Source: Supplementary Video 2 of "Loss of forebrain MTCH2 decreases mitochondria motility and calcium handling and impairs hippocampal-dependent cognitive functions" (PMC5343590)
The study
The authors delete MTCH2 in mouse forebrain excitatory neurons (MTCH2 F/F CamKIIα-Cre+) and compare these mice, and hippocampal neurons cultured from 1–2-day-old pups, with MTCH2 F/F littermate controls, looking at mitochondria, synapses and behaviour.

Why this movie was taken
It belongs to the live imaging of mitochondria in cultured primary hippocampal neurons. Neurons were transfected with MitoDsRed, which labels mitochondria (shown orange), and CamKIIα-GFP; only the orange signal is apparent in the frames supplied. Spinning-disc confocal, 60x oil objective, 37 °C, 5% CO2. Methods give one image every 10 s for 3–5 min; the file has 31 frames. Axon sections at least 50 µm from the soma were chosen for analysis. Single panel; no printed clock, label or scale bar. The caption does not give the genotype: one of two videos, it may be the MTCH2-deleted neuron, but this is unsure.

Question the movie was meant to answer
Do the labelled mitochondria in this neuron change position during the recording, and if so which ones, how far and in which direction?

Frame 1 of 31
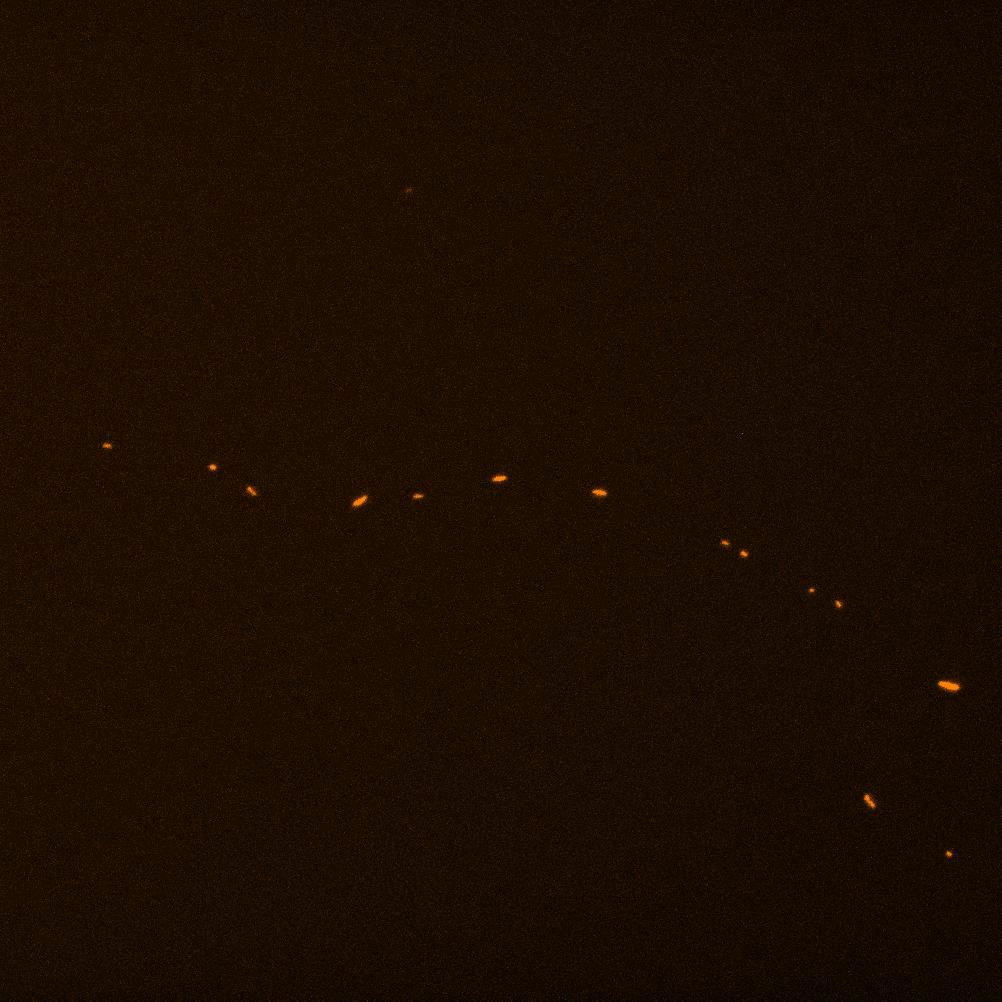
The axon of a cultured hippocampal neuron is holding its mitochondria as separate short units strung out along its length, the usual arrangement in axons; dendrites generally carry longer, more crowded ones. MitoDsRed marks only the mitochondria, so the axon itself is unseen and its path is inferred from about a dozen organelles lying along one gently curving line. Most are dots or short rods with long empty stretches between them, and the rods lie roughly along that path, as expected of organelles confined in a thin process. Two more lie off the line beyond its far end, with a faint one well to the other side, probably in branches or other neurites.

From other work, kinesin-1 carries mitochondria outward and dynein carries them back along microtubules, through Miro/TRAK adaptors on the outer membrane, while anchors such as syntaphilin hold many in place, often near synapses, to supply ATP and buffer calcium. MTCH2 sits in that same outer membrane, so the experiment asks whether its loss alters this traffic. The genotype here is uncertain, and with the soma out of view I cannot tell outward from return travel. One frame gives only starting positions; which mitochondria are anchored and which are moving is still open.

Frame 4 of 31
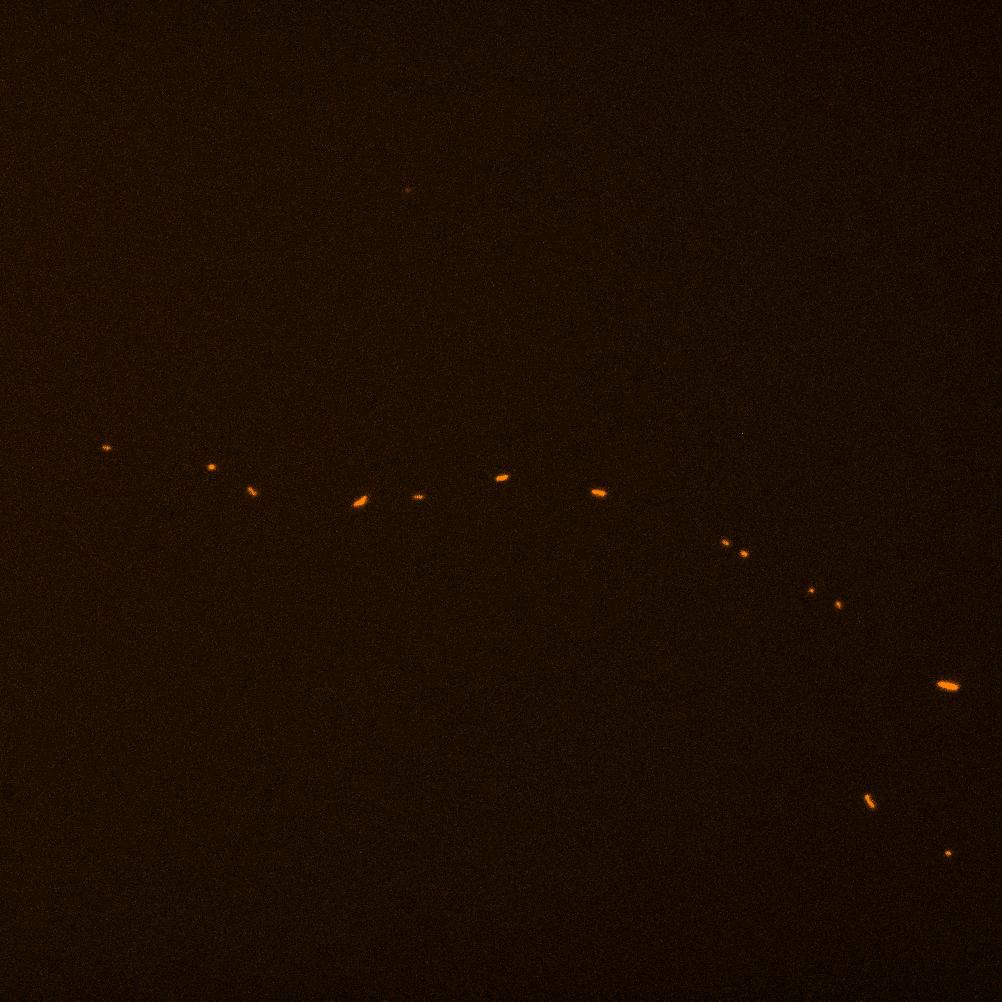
Over these 30 s the axon keeps nearly all its mitochondria parked: the same organelles are present in the same order, the gaps between them persist, and none has entered, left, split or merged. From other work, motor-driven mitochondria move at roughly 0.3–1 µm/s, so a sustained run at that speed would have carried one many times its own length by now.

The one possible exception is the rod near the middle of the string, which has crept along the axon toward its neighbour on the side of the largest mitochondrion. It covers only a fraction of its own length, while that neighbour stays put, so drift of the whole field does not explain it. This could be a brief motor pull against a tether or slack in the anchoring. The outermost dot at the other end shifts slightly sideways, more like wobble of the organelle or process than transport. Stillness this brief cannot distinguish lasting anchorage from a pause, or show an MTCH2 effect.

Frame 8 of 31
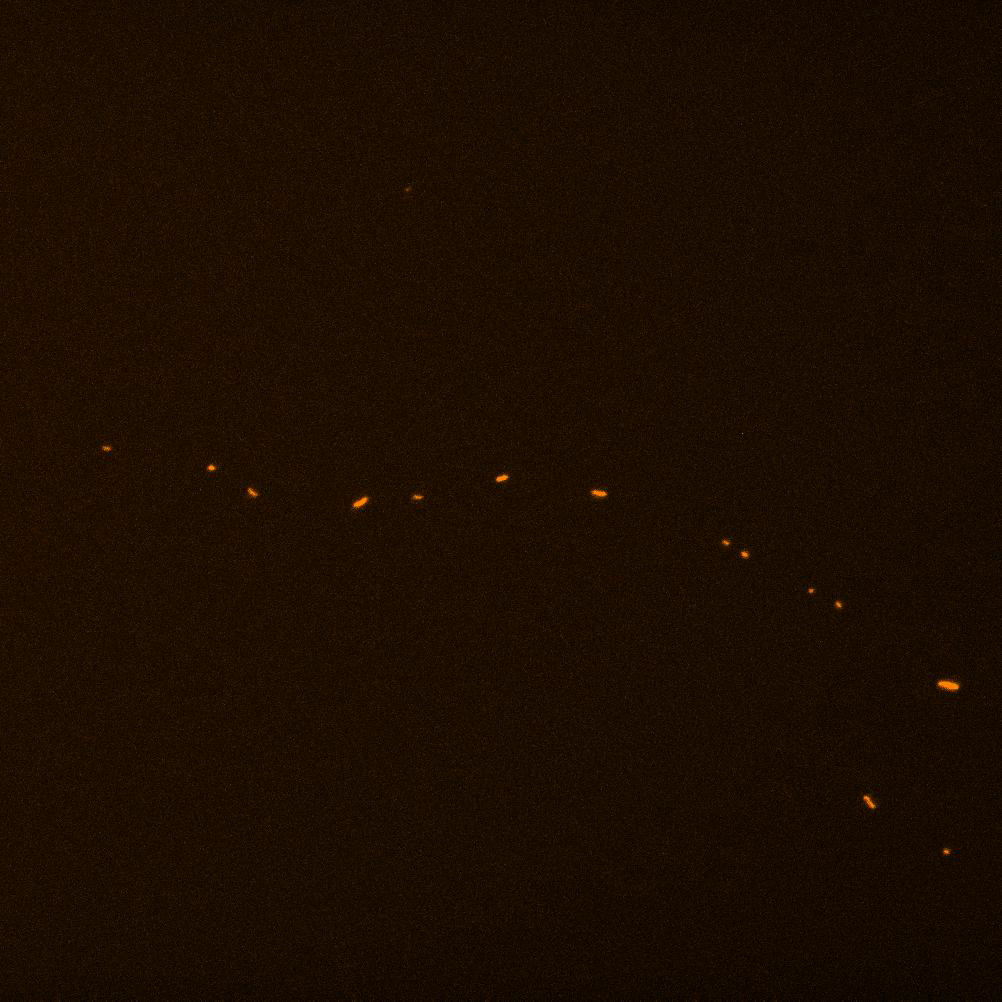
The axon is still holding its mitochondria in place, now through 70 s. Every organelle on the string keeps its place and spacing in each frame of this 40 s interval, with no arrival, departure, fusion or division. The mid-string rod that crept earlier has not continued, which weakens the idea of a starting motor run and favours a brief tug or slack within a tether.

The two organelles off the line, beyond the largest mitochondrion, show small local motion. The dot edges about a third of its own width back toward the string. The rod near it keeps its centre, so whole-field drift is unlikely, but it bends and shortens by about a tenth from 40 to 60 s and is straight again at 70 s. Loose tethering or flexing of their neurite fits such small movements better than sustained transport.

Persistent stillness makes anchoring, probably by syntaphilin-like docking, more plausible, but disengaged or inactive motors would look the same. Without a control or known genotype, it cannot be credited to MTCH2 loss.

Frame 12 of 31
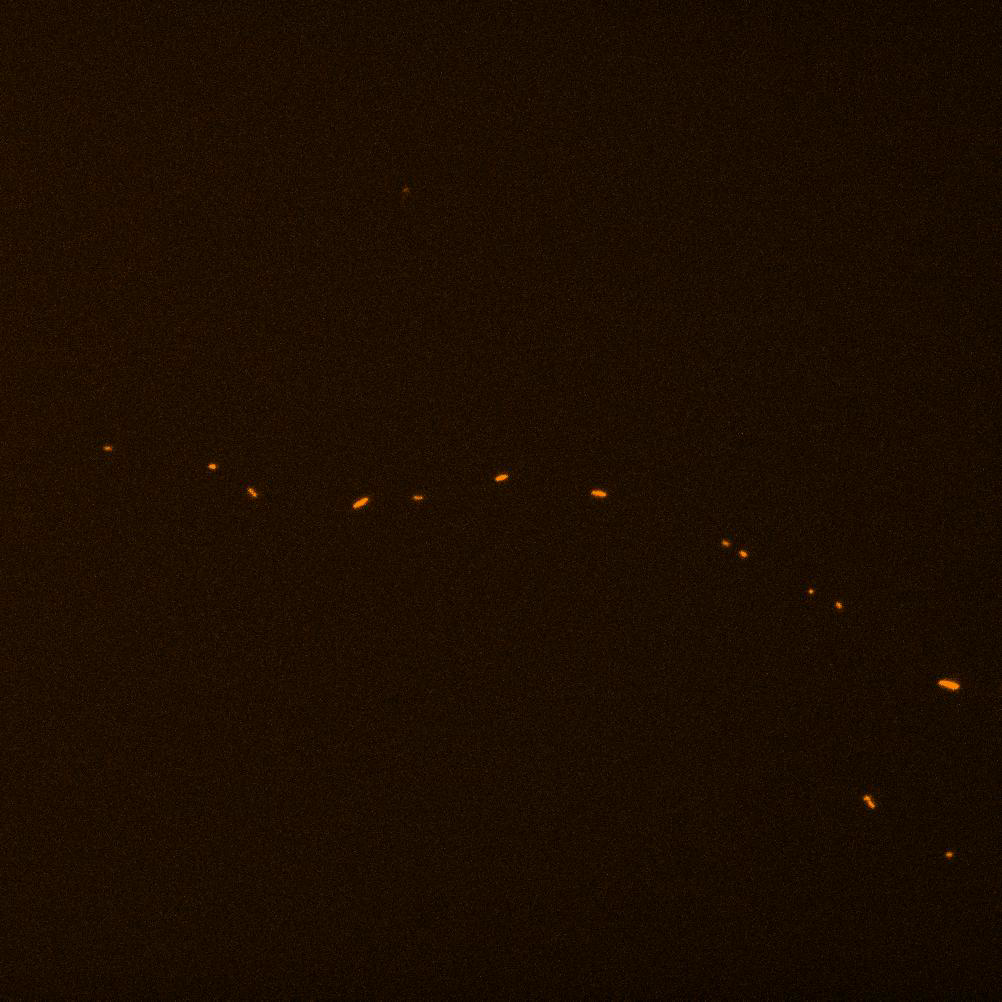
The axon's mitochondria remain parked through 110 s: each organelle keeps its place in the string, and none has travelled, arrived, fused or divided. At typical motor speeds even one 10 s interval of sustained running would show as a clear displacement, so long runs are absent here, though a short hop out and back between images could be missed.

The small off-line mitochondrion beyond the largest one now edges the other way, away from the string by about half its own width, while the rod near it and the largest mitochondrion hold still. This reversal strengthens the reading of a loosely tethered organelle, or of a flexing neurite, over directed transport; brief opposing pulls by kinesin and dynein could look the same. The dots at the far end of the string shift only by amounts close to measurement error.

Lasting docking is therefore more likely than a brief shared pause, but which anchor holds them, and whether MTCH2 matters, remains unresolved.

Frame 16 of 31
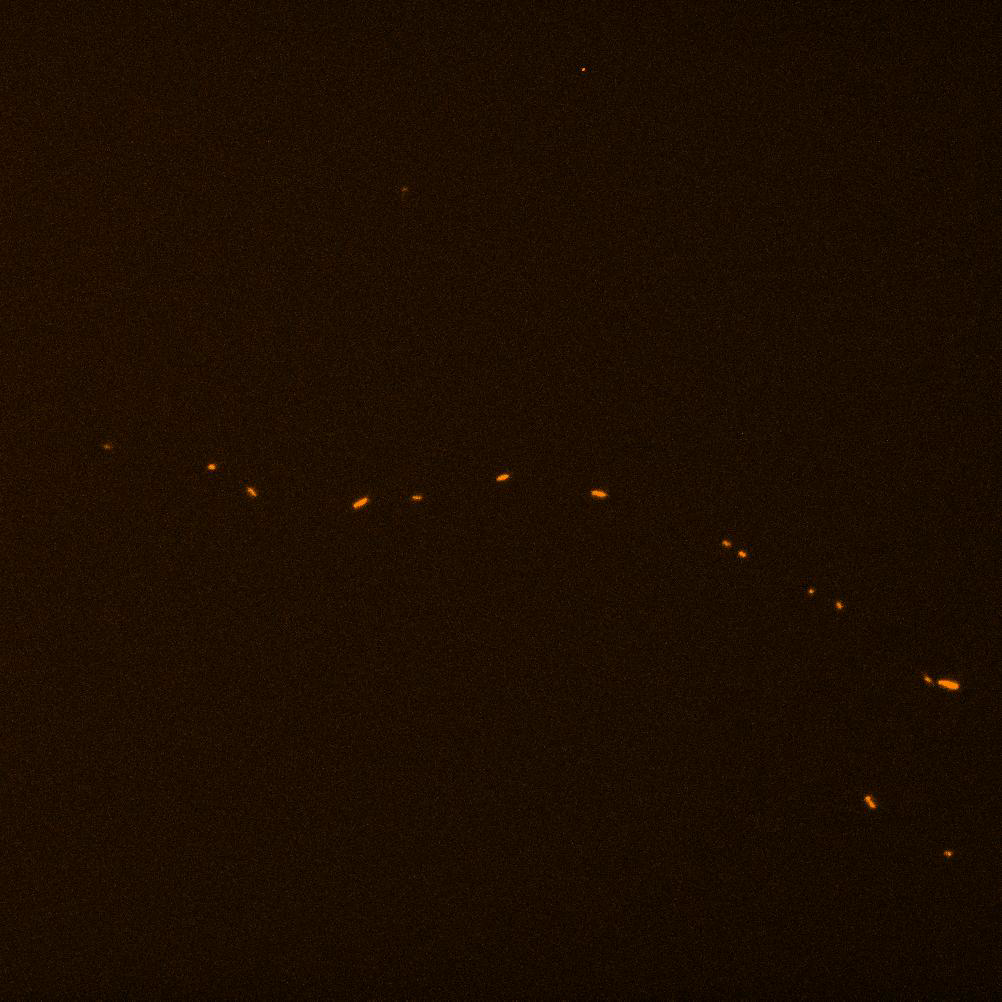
The axon now shows active transport: a small mitochondrion enters from beyond the largest one at 120 s, meets its near end at 130 s, is indistinguishable from it at 140 s and lies on its far side at 150 s, travelling in one direction toward the rest of the string. It covers roughly one and a half lengths of the large mitochondrion in the first 10 s, then a little under two in the next 20 s, so it slows during the passage. Kinesin or dynein is probably pulling it along a microtubule, but polarity is unknown.

The large mitochondrion keeps its place and shape, so passing alongside is the simplest reading; crowding could cause the slowing. Transient fusion followed by fission would look alike with a single matrix label.

The other mitochondria do not travel. The off-line rod bends and shortens at 120–130 s and recovers by 150 s, again local flexing. The outermost dot at the far end of the string loses nearly half its signal while its neighbours keep theirs, so it has probably slipped partly out of focus with its stretch of process.

A mover in the same axon weakens my earlier alternative of generally inactive motors and favours docking of individual organelles. It also shows that transport persists in this neuron, whatever its genotype.

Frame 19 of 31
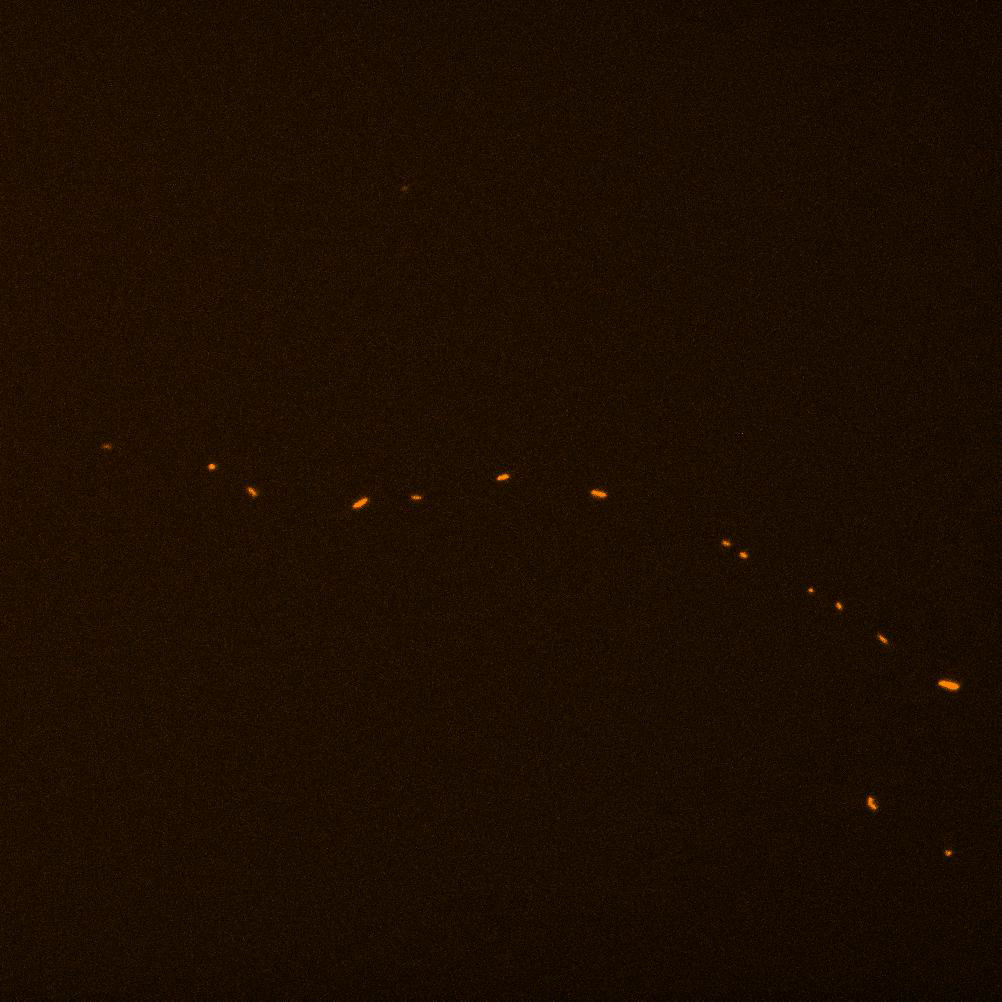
The travelling mitochondrion keeps going in the same direction after passing the largest one, and it speeds up. It moves about half the large organelle's length in each of the first two 10 s steps, then nearly two lengths in the third, reaching the gap before the next parked dot. Because it was still slow after separating, crowding alone does not explain the delay. Weak motor engagement, a transient tether or a change of microtubule track is also possible, and faster running probably resumed once the motors were fully engaged. Its thinner, longer outline in the last frame could be stretching under pull or motion during the exposure.

The off-line rod bends again but barely shifts its centre, which fits one end being pulled or its neurite flexing. The other mitochondria remain docked, so transport is selective, organelle by organelle. The largest mitochondrion's unchanged size and place still favour simple passing, although brief fusion is not excluded.

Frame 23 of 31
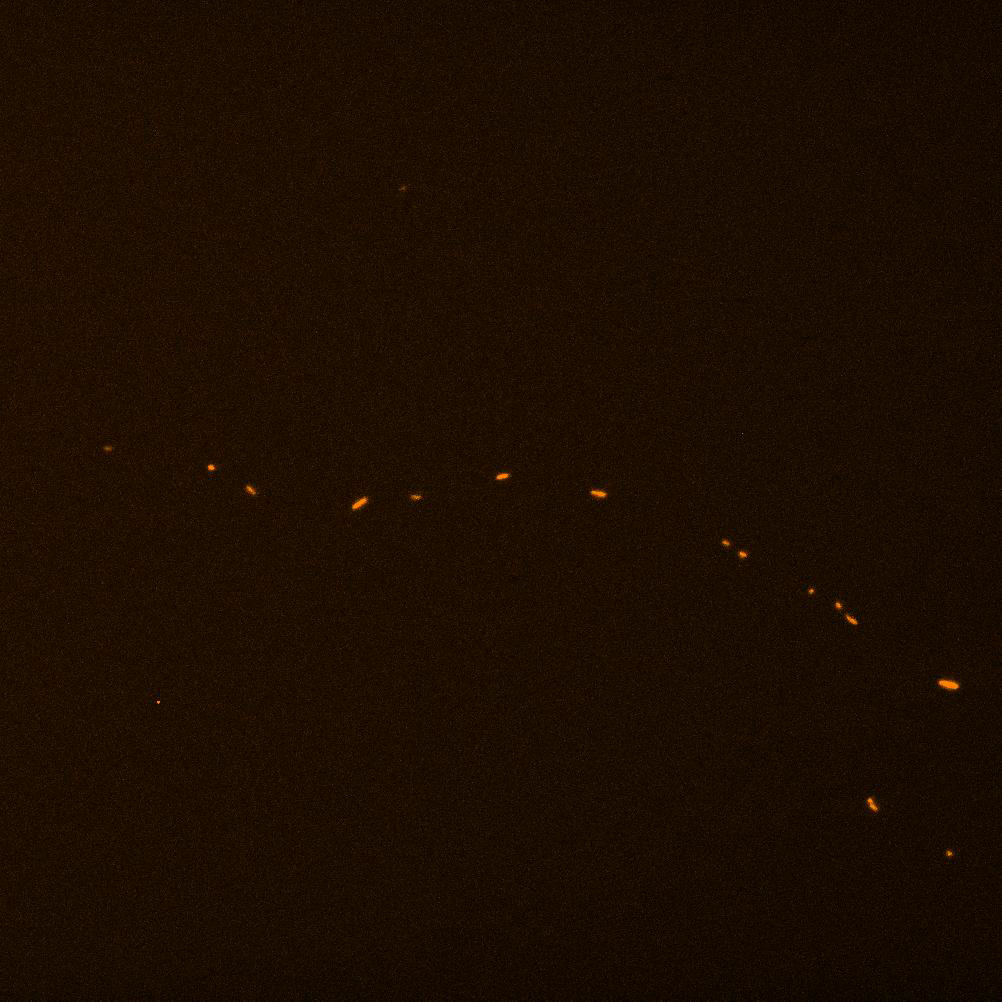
The travelling mitochondrion is moving in bursts and pauses. It advances about one length of the largest mitochondrion by 190 s, nearly stalls until 210 s, then moves another half length, ending just short of the next parked dot. Direction never reverses, so repeated engagement of one motor type against brief tethering or weak microtubule attachment is more likely than an even kinesin–dynein contest. The full motor engagement I proposed earlier did not last; this stall came before contact with the parked dot, so obstruction by that organelle is not needed to explain it.

Its shape changes with its movement: compact while slow, then almost twice as long at 220 s, when its front has advanced about twice as far as its rear. That fits pulling from the leading end, but blur from a fast burst, or an organelle that had been tilted in depth now lying flat in the focal plane, would look similar. A narrow gap to the parked dot remains, so fusion is not shown.

The other string mitochondria stay docked, and the off-line rod bends and compacts without travelling, consistent with local tugging or a flexing neurite.

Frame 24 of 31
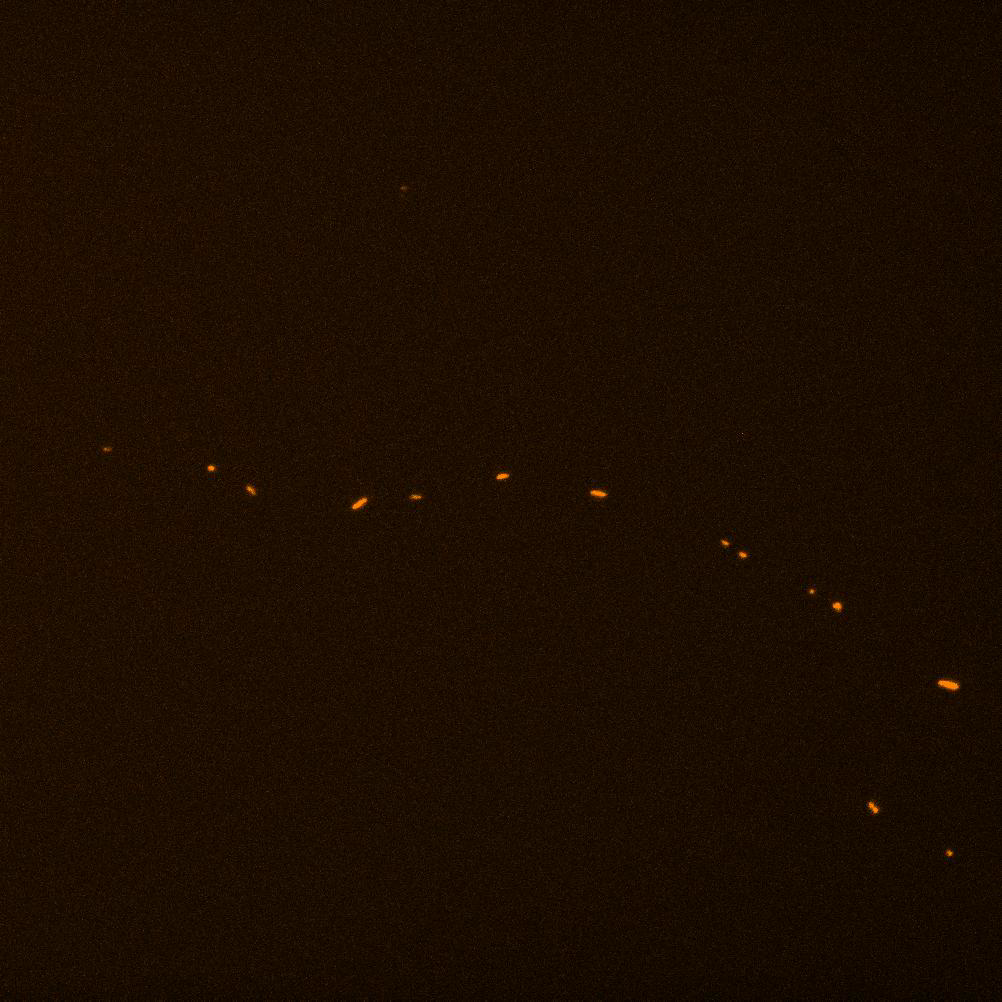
The travelling mitochondrion has caught up with the parked one. By 230 s it has closed the last gap, advancing nearly one length of the largest mitochondrion in 10 s, and the two now form a single, larger MitoDsRed spot at the parked dot's position. The next small dot ahead has not moved, so the traveller has not run past unnoticed.

The joint spot is rounder than the stretched traveller was, so that organelle has probably compacted again, as it did in its earlier slow phases, and lies beside or over the docked one. Its earlier passage by the largest mitochondrion makes temporary overlap in a narrow axon the simplest reading. Docking there or outer-membrane fusion would look the same with one matrix label. Re-emergence on the far side, with a dot left behind, would favour passing, although brief fusion and fission could still mimic it.

The other string mitochondria remain docked, and the off-line rod shifts only slightly.

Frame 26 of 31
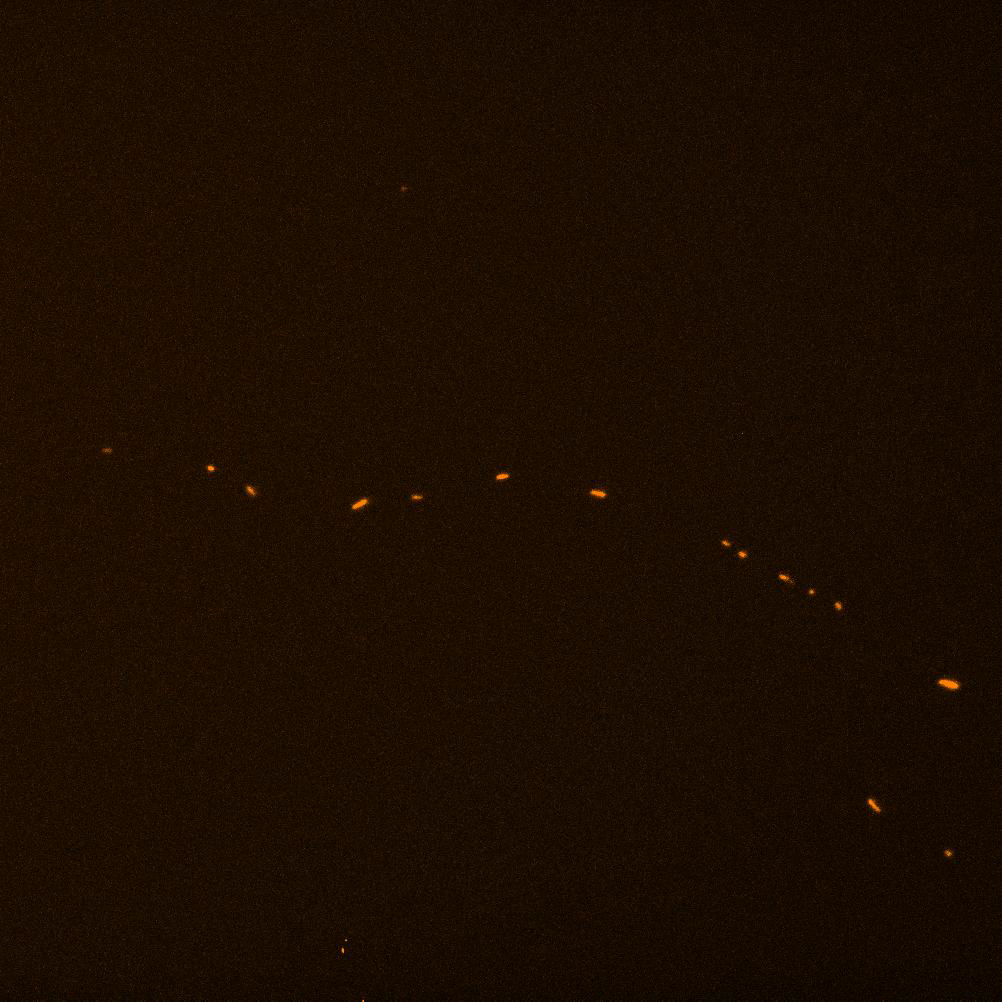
The travelling mitochondrion is passing the docked ones without stopping for long. By 240 s it has left the first parked dot, which returns to a small spot in its old place, and overlaps the next, lengthening that dot's outline. By 250 s it lies clear on the far side, heading for the next pair, and the second dot also stays behind. This rules out lasting docking or a lasting merger at the first dot. Having now passed three organelles that kept their places and approximate sizes, it is most simply sliding alongside them; brief fusion and fission is not excluded.

It covers over one length of the largest mitochondrion in each 10 s step, so its motors are probably well engaged and the docked organelles are little obstacle here. Its brighter front and faint tail suit pulling from the leading end, or motion blur.

The off-line rod straightens without travelling, as if tugged locally or carried by a flexing neurite, while the rest of the string stays docked.

